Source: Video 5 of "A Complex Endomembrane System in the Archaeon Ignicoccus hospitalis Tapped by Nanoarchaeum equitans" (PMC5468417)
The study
The authors use serial sections, FIB/SEM and electron tomography to work out the 3D anatomy of Ignicoccus, marine archaea that grow best at about 90°C, and the contact between I. hospitalis and Nanoarchaeum equitans. Ignicoccus cells have no S-layer; they have an inner (cytoplasmic) membrane and an outer cellular membrane, with an inter-membrane compartment between them.

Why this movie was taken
Electron microscopy shows only fixed or frozen cells, so the authors also filmed living cells by phase contrast light microscopy at 90°C. They used strain MEX13A, an Ignicoccus isolate from the East Pacific whose cells can be unusually large (up to 20 µm). There is no fluorescent marker or colour; grey levels are phase contrast only. Single panel, one round cell in view, small image (68 x 58 pixels), 300 frames. No treatment is described. The video is described as real time, but no frame interval, clock or scale bar is given.

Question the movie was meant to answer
What, if anything, happens over time to the inner membrane system of a living cell at its growth temperature?

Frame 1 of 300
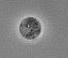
A single Ignicoccus cell, strain MEX13A, lies here at about 90°C with its two-membrane body intact. From work on I. hospitalis, the inner membrane encloses the cytoplasm with its DNA and ribosomes, and the wide inter-membrane compartment around it holds tubes and vesicles continuous with, or derived from, the cytoplasm. Unusually, the ATP synthase and the hydrogen-sulfur respiratory enzymes sit in the outer membrane, so ATP is probably made in the compartment outside the cytoplasm, and the inner membrane system has to handle exchange between the two spaces. Electron microscopy catches that system at one instant; this movie asks whether it is fixed architecture or keeps rearranging in life.

The outer membrane holds a nearly circular outline, as expected of a closed, pressurised or tensioned envelope without an S-layer to impose another shape. Inside, the cell is phase-dense but uneven: dark patches, probably protein- and ribosome-rich cytoplasm, alternate with paler regions that may be inter-membrane compartment. One small bright spot near the centre could be a low-density vesicle or a refractile granule. The membranes themselves are not resolved, and the finest stripes may be compression. Whether any of this moves, one frame cannot tell.

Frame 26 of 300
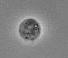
The cell's interior is mobile while its outer membrane keeps the same round outline and diameter. The small dense and refractile bodies are redistributed between sampled frames: the central bright spot is gone by frame 5, two appear at frame 18 (one near the envelope, one deeper in the lower half), none is distinct at frame 22, and one lies near the flank now. If playback is at ordinary video rate, this takes about a second.

Rolling of the whole cell is a poor explanation, because a broad dark region at one side, probably cytoplasm, stays put from frame 5 onward while its surroundings change. More likely, vesicles, tubes or granules move within a fluid interior, and some pass through focus, which can switch a particle between bright and dark. The bright spots therefore cannot be counted as one tracked vesicle, or as fusion or fission. Thermal motion at 90°C could suffice; active membrane remodelling is possible but not shown. Compression makes the finest texture unreliable.

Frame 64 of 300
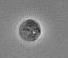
The cell keeps moving its internal bodies while the outer membrane stays round and at constant size, so this mobility comes without visible swelling or loss of integrity. A dense body sits at the lower left until about frame 38, and one lies at the bottom by 40 and at the lower right from 43, probably the same body sliding along the envelope. Refractile material moves down the right flank by frames 39-43, is higher again at 46-48, breaks into fainter spots by 52, and is sharp again deeper inside from 63. From about 57, small dense bodies also move into the smoother, paler left part of the cell.

The dark cap at the top and a faint body on the lower envelope rock in step by about ten degrees, so the cell as a whole turns slightly, but too little to explain these paths. The cap is probably the main cytoplasm; the paler region may be inter-membrane compartment carrying vesicles or tubes. Water at 90°C has about a third of its room-temperature viscosity, so diffusion could move small bodies this far in a second or two. No fusion or budding is resolved.

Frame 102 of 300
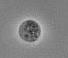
The cell keeps reshuffling its interior, but not all parts move alike. The refractile body is sharp at most frames from 63 to 70, again at 75, 81, 84 and 87, bright at 91-93 and 96-100, and faint now, with dim spells of only a few frames between. It stays on the right side but wanders about a quarter of the cell diameter, from the lower right at 87 to the right flank by 97-100. One particle bobbing through focus within a limited space explains this more simply than vesicles repeatedly forming and vanishing, though its identity is not proven.

On the opposite side, one compact dense body lies left of centre at frames 65-71, two sit side by side at 86-88, and a single broader one lies at the lower left from 97. The change from two to one could be overlap or loss of focus, so it is not evidence of fusion; the broader body may be a lobe of cytoplasm or a vesicle, and its slower drift would suit greater size or attachment to the inner membrane. A pale area persists near the upper centre beneath the dark cap, as it has since the early frames, possibly inter-membrane compartment.

The earlier diffusion estimate holds only in watery fluid; crowded cytoplasm would slow these bodies. The outer membrane keeps its round shape.

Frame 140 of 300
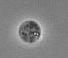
The cell's refractile material now behaves like a small group of bodies that jostle together but stay in one region. A single intense spot at frame 115 is followed by an oblique pair at 121, one dominant spot at most frames from 123 to 130, a touching pair at 131, weak or absent signal at 133-139, and a side-by-side pair now, with a fainter third beneath. One particle bobbing through focus is therefore too simple a picture. The changing number could come from bodies overlapping or leaving focus, so it does not show vesicles splitting or fusing.

The bodies have stayed on the right side since about frame 64 while constantly rearranging, so they are probably confined by a fold of inner membrane, tethered to it, or held in one pocket of compartment. Thermal motion within such a cage would be enough.

From about frame 115 the edge of the dark cap and the faint body on the lower envelope turn together, clockwise, by about 15-20 degrees. These two landmarks lie on opposite sides, so the cell as a whole is probably rotating slowly beneath the faster jostling. The lower-left dense body reaches the envelope by frame 108, then gives way to several smaller dark spots, weakening the idea of a slow, attached lobe. The outer membrane stays round.

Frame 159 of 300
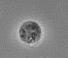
The cell's refractile material is no longer held on its right flank. A bright body stays near that flank through frame 149, fades by 153, then an elongated, dark-rimmed body appears nearer the middle at 156 and moves to the bottom, where an oblique one lies close to the lower envelope now. If this is the same material, it crossed about a quarter of the cell diameter in ten frames, so the confining pocket or tether must be leaky, movable or absent. A different body coming into focus is also possible.

The elongated form could be a tube or stretched vesicle, which would fit the tubes known from electron microscopy, but two overlapping bodies or motion blur would look similar.

Dense bodies reach the left envelope at about 142, entering a margin that had been pale and almost empty since the start, and begin to move up it. The cap and the lower-margin body meanwhile turn about another ten degrees, in the same clockwise sense as both groups. Slow rotation of the cell therefore adds to the displacement, but the refractile material swings round by some 60 degrees, so most of its movement is within the cell. Diffusion, local flow or movement of the inner membrane could each cause it, while the outer membrane remains round.

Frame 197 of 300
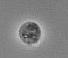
The cell now moves material along its lower and left sides while its larger landmarks come nearly to rest. The refractile body shifts from the bottom (frame 165) to the lower left by 171, is sharp there at 176-178, is lost at 184, reappears at 188, and a bright, elongated body lies near the same spot now. That is consistent with a quick displacement followed by bobbing through focus.

Dense bodies climb the left margin over the same interval and form an arc at the upper left by about 182-184, but then turn back and lie low on the left flank again by 194-197, leaving the upper-left margin pale. The climb, in the same sense as the refractile body, hints at local flow or inner-membrane movement carrying several bodies together; the return, with the refractile body staying put, shows that they are not locked together.

The slow turning of the cap and lower-margin body levels off by about frame 170, so whole-cell rotation cannot explain these later movements. The cap now reaches the right flank, and a pale patch persists beneath it. The refractile body repeatedly shows a bright core with a dark rim (frames 167, 171-180, 188). A vesicle would look like this, but so would a granule out of focus. The outer membrane stays round.

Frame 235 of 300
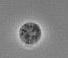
The cell reverses the drift it showed earlier: its refractile body moves from the lower left back toward the lower centre (frames 200-206) and shrinks to a small spot amid dense bodies by 210, and faint refractile material shows at the bottom at 230-235. Such a reversal argues against a steady circulation; short, back-and-forth displacements fit better.

Dense bodies leave the lower part of the left flank at about 212, exposing a pale crescent beneath the outer membrane at 213-220, and from about 224 they lie at the left and upper-left margin. The upper-left margin, pale while these bodies were low (about 186-200), has meanwhile filled. The pale gap thus changes place with the dense bodies, as if they slide along the inside of the envelope through a paler space, perhaps inter-membrane compartment. The left margin was pale for the first 140 frames too, so this is no new opening. The inner membrane could also have drawn back briefly, since dense material stands well inward at 214-216, but the crescent's straight inner edge may be compression.

A pale patch right of centre, already there by 153, persists beneath the dark cap. The cap and lower-margin body turn together by about another ten degrees between 205 and 220. The cell thus probably combines slow whole-cell turning with fast small bodies. The ring-like form at 222 is too brief to call a vesicle. The outer membrane stays round.

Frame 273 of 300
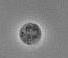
The cell again clears dense material from its left flank and then refills it. Dense bodies leave that flank by about frame 238-241 and collect along the upper-left margin, where they stay until about 268 while a pale crescent lies below them, clearest at 254 and still present at 267; by 273 dark bodies are back at the left edge. The return, within about six frames, is faster than the crescent's lifetime. Because the cleared flank and the crowded upper-left margin appear together, the bodies most simply slide along the envelope within a paler space. A shift of the inner membrane away from the outer one, or a large pale vesicle pressed against the envelope, would look similar; tomography of I. hospitalis does show a vacuole-like body in the inter-membrane compartment.

A dark-rimmed body recurs near the bottom (frames 245-250 and 266-270), so refractile material has not left that region. The cap and lower-margin body turn back together by about ten degrees between 255 and 265, so the slow turning of the cell is not one-way. The pale patch right of centre persists beneath the cap. Ring-like forms at 248 and 273 could be vesicles or defocused granules; the sharp vertical divide at 273 is probably compression. No fusion or budding is resolved.

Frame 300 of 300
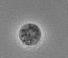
The cell ends the movie with its contents still moving, so their arrangement is not fixed at growth temperature. Refractile material at the lower centre (frames 275-283) becomes intensely bright at 284, moves toward the lower left by 287, disappears at 288, is bright and slightly further inward at 290-292, dims by 295 and is faint near the bottom now. This supports back-and-forth displacement with passage through focus, although continuous identity is unproven.

Dense bodies gather beside it at 287-291, then spread out; their brief ring at 291 could be a vesicle or simply overlapping granules. The upper-right dark cap persists at a nearly steady angle and the pale patch beside it weakens, so the larger domains change more slowly.

The dense bodies of the upper-left margin have slid down the left flank by about 278-290, and the upper-left margin is pale again, as it was near frame 190. This repeats the exchange of dense bodies and pale space along the envelope and needs no widening of the inter-membrane compartment. The outer membrane stays round throughout. Whether heat alone or active inner-membrane remodelling drives this remains open; comparing energy-depleted cells at 90°C would help.

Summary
The *Ignicoccus* cell keeps a fluid, unevenly organised interior inside an outer membrane that stays round and constant in diameter for all 300 frames. In *I. hospitalis* that interior is dense cytoplasm within an inner membrane, surrounded by a lightly contrasted compartment, up to about a micrometre wide, containing dense tubes and vesicles (PMC4429474). Here, small dense and refractile bodies are already redistributed between frames 1 and 26. Refractile material stays mostly on the right and lower-right side from frame 63 to about 149, lies near the bottom at 159, reaches the lower left by about 171, then wanders back and forth along the lower side until 300. The left margin is pale and almost empty until about 140; dense bodies then enter it and slide up, down, up and down again along the envelope, leaving pale stretches where they are absent. A dark cap, probably cytoplasm, persists. Its edge and a faint body on the opposite, lower envelope turn together by about 35 degrees between frames 115 and 170 and rock by about ten degrees at other times, and the cell drifts by about a quarter of its diameter, so the whole cell moves slowly too. Heat-driven motion in a low-viscosity interior could explain much of the faster movement. If playback is at ordinary video rate, the movie spans about ten seconds.

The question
The movie answers partly. The contents of the living cell clearly rearrange at 90°C: compare frames 1, 64, 159, 235 and 300. Slow rotation of the cell contributes, but the refractile and dense bodies move farther, faster and in both directions relative to the cap, so they change place within the cell. The authors describe the movie as constant reorganization of the inner membrane system, and bodies of this kind could be its tubes, vesicles and lobes. That the inner membrane itself changes shape remains an inference: neither membrane is resolved, and no tube formation, budding or fusion is demonstrated. The pale crescents at frames 213-220 and 254-267 can be explained by dense bodies sliding along the margin. Nor can the movie separate active remodelling from thermal motion, and one cell cannot show how general the behaviour is.

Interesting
First, dense bodies and pale space exchange places along the left envelope: the flank is pale when the bodies are at the upper left (238-268), and the upper left is pale when they are low (186-200, 285-300). The bodies may be tubes or vesicles sliding through a wide inter-membrane compartment on one side of an off-centre cytoplasm, an arrangement that tomography of *I. hospitalis* shows; retraction of the inner membrane is the alternative. Confidence is low to moderate; heat-tolerant membrane dyes with fast optical sectioning could test it.

Second, refractile bodies jostle on one side for some 80 frames, then appear at the bottom by 159, during the slow turn of the cell. They may be held temporarily by membrane folds or tethers, then released. Confidence is low, because a different body could have come into focus. High-speed tracking in three dimensions, corrected for the cell's rotation, could distinguish caged from free diffusion. In bacteria, energy-dependent forces are thought to fluidise the cytoplasm (PMC13707461), so comparing energised with energy-depleted cells at 90°C would test for an active share.

Third, the refractile material recurs throughout, often as a bright core with a dark rim, and looks unlike the dense bodies. It could be a vesicle with dilute contents, or a granule, perhaps sulfur or another inclusion; its chemistry is a guess. Raman microscopy or correlative cryo-electron tomography with elemental analysis could identify it.

